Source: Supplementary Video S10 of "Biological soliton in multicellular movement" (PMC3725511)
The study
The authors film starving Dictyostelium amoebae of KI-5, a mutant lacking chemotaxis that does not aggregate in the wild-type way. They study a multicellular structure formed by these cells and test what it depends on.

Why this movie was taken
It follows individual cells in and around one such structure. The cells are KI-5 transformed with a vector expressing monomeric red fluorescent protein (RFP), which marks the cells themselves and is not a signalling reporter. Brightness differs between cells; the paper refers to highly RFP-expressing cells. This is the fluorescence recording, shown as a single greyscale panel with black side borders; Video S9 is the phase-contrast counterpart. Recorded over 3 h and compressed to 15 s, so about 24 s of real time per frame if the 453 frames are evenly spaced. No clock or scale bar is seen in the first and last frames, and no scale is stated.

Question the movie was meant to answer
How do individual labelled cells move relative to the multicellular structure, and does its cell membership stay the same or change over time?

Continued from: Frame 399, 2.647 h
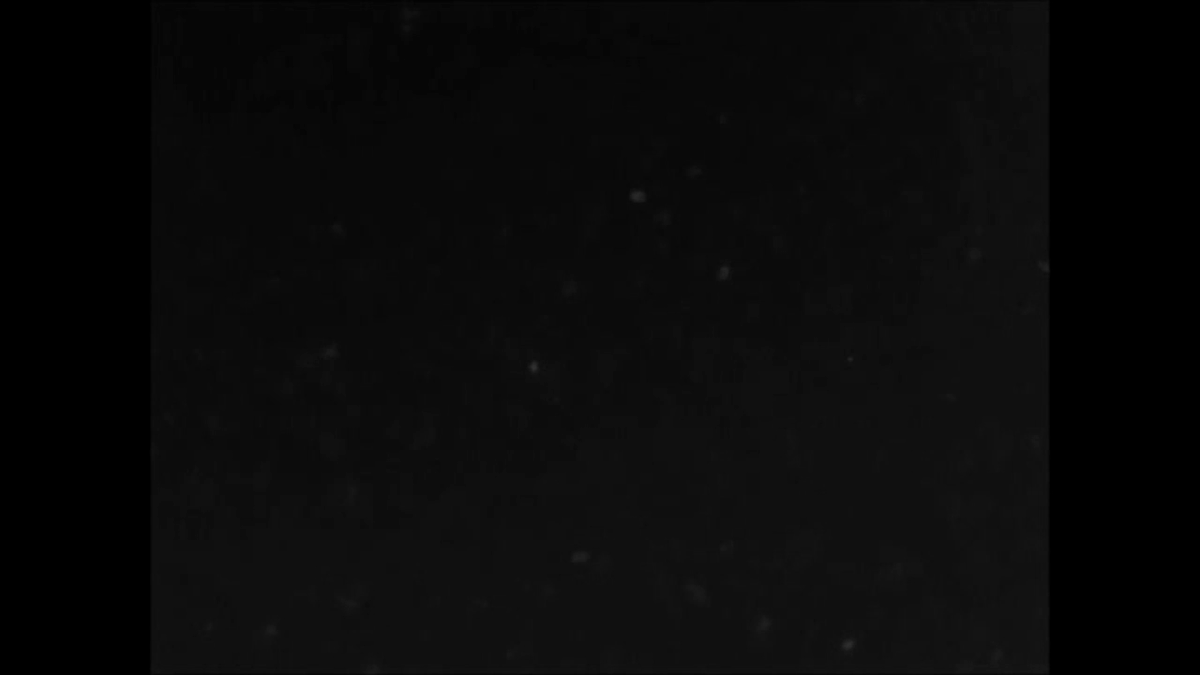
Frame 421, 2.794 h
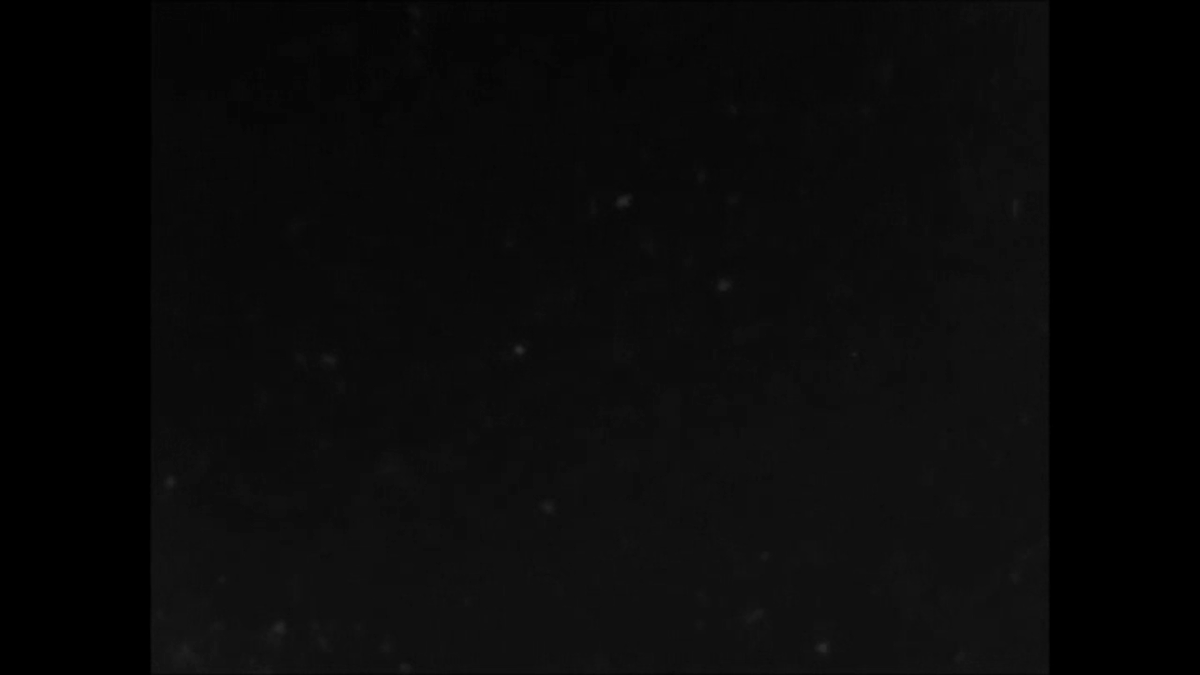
The scattered amoebae keep alternating between independent runs and turning in place, but a new group may be entering at one corner of the field. There, a cell emerges from the edge about halfway through and crawls inward five or six cell lengths in under five minutes. Several more labelled cells and a dim glow now lie behind and beside it. This could be a third band arriving or a few wanderers; a common heading is not yet shown.

Elsewhere, an isolated cell runs about four to five lengths in the first four minutes, fastest around the second, then turns and wanders. The compact cell advances nearly two lengths over the same period and stalls. The brightest mid-field cell moves out and doubles back, netting about one length. These switches probably reflect one actin front gaining, then losing, dominance. Headings differ, and the tiny body barely shifts, so drift is not responsible.

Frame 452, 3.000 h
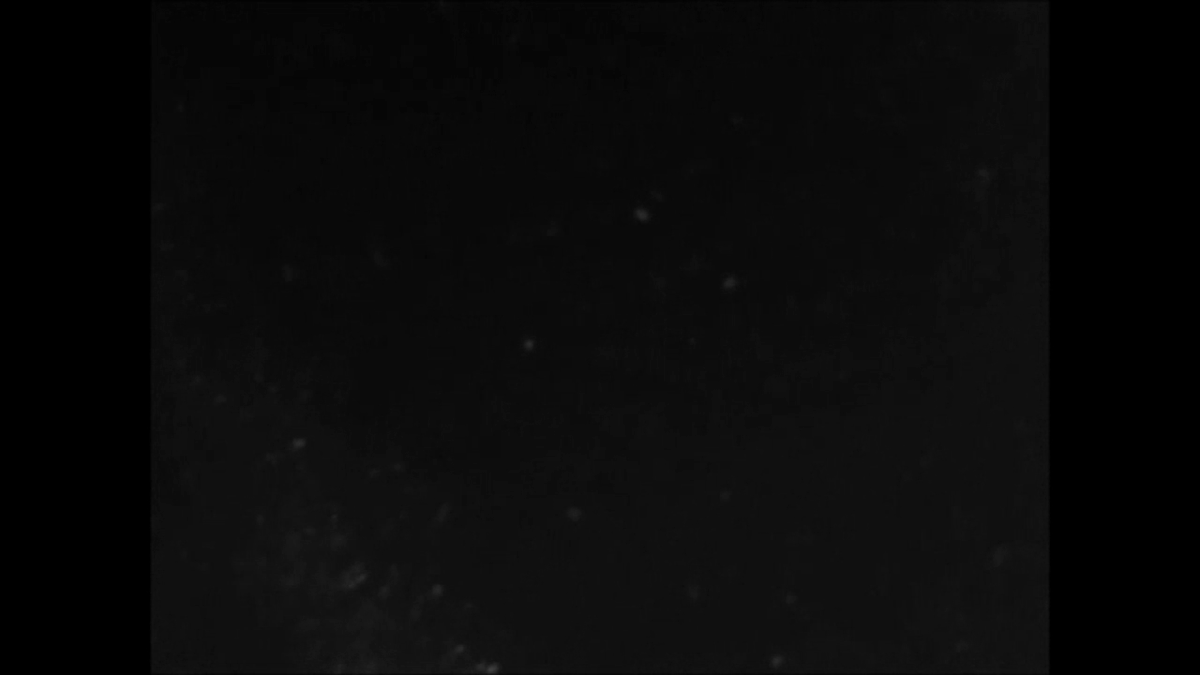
A third band has now entered: the glow at the corner becomes a dense front of many labelled cells crawling into the field, so aligned groups have crossed this field repeatedly. Its leading tracers travel at a clear angle to the second band's course, so the heading belongs to each band rather than to the ground.

The band's members again advance unequally. One bright tracer moves forward for about eight minutes, then stalls, while a bandmate advances steadily for the last six and draws about level with it. The stalled cell's actin front has probably weakened, but it remains inside the band.

A bright cell ahead crawls obliquely at first, pauses as the crowd reaches it, then moves forward at the leading margin. It is a probable recruit, as contact-based realignment predicts, although it might already have belonged to the band.

Another cell ahead stays nearly put, then runs partly away before the front visibly reaches it; chance persistence could explain this. The mid-field cells shift only a little, excluding drift and showing no clear long-range attraction. The movie ends before this band's losses can be judged, but overall it supports a moving form whose membership changes.

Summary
Starved KI-5 amoebae travel as dense bands whose members crawl on roughly parallel paths. The first band crosses part of the field and leaves (0–0.5 h), a second enters from about 0.3 h, shows a sparse rear in labelled cells by 0.83 h and exits by 1.94 h, and a third front enters obliquely at one corner from about 2.75 h. The ground between bands is not empty: the phase-contrast counterpart shows it covered by irregular clusters of amoebae. Labelled cells there still crawl, but on differing headings, so band membership appears to align movement more than simply enable it.

The second band moves somewhat faster than its average member, so cells slip rearward even while aligned, although the fastest keep up. At its front, cells took up its heading as the crowd arrived (0.39–0.64 and 0.92–1.12 h). At its rear, cells stalled, slowed or turned along the margin and were left behind (0.64–1.68 h), still motile. From 1.96 to 2.8 h, labelled cells between bands alternated between short runs and turning in place.

Actin-driven protrusion probably powers the crawling, and local contact probably aligns it. Later work on this strain implicates contact following that depends on TgrB1 (PMC7213982), but neither contact nor molecules are visible here.

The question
The movie answers this fairly well for the second band. Most tracers inside it move forward with it at unequal speeds, on average more slowly than its edges advance. Membership changes: two cells ahead join on its arrival (by 0.639 and 1.118 h), and labelled cells drop out behind (by 0.825, 1.217, 1.397 and 1.676 h) while the band continues. It therefore behaves as a travelling form that gains cells in front and loses them behind, rather than a fixed group, as later measurements on this strain also concluded (PMC7213982). Many tracers nonetheless stay for tens of minutes. An exact turnover rate cannot be given, because few cells are bright, the image darkens, and bands leave the field.

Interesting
First, bands recur, but not evenly: the second passes the exit side about 1.3 h after the first, whereas the third reaches its entry corner about 2.5 h after the second did, on a tilted course. With three bands this does not support a fixed period. Spacing might reflect cell density, the bands' different headings or recovery of shed cells; wide-field recordings at several densities would test this.

Second, shed cells did not visibly rejoin or follow the departing band. One turned back from the rear fringe and ran nearly the opposite way for many cell lengths (1.6–2.1 h). A bandmate also passed close to another without redirecting it (1.397 h). Since unlabelled neighbours are present between bands, mere proximity seems insufficient; alignment may need sustained contact with already aligned cells, or some cells may be temporarily unresponsive. I am moderately confident of the behaviour, but not of its cause. Sparse two-colour labelling with membrane and actin markers, plus adhesion mutants mixed into bands, could separate these.

Third, cells between bands switch between runs and turning, and one close pair soon parted (2.19–2.42 h). Bands may stabilise an intrinsically short-lived polarity. This is tentative; comparing actin-front lifetimes inside and outside bands, and in pairs versus larger clusters, would test it.

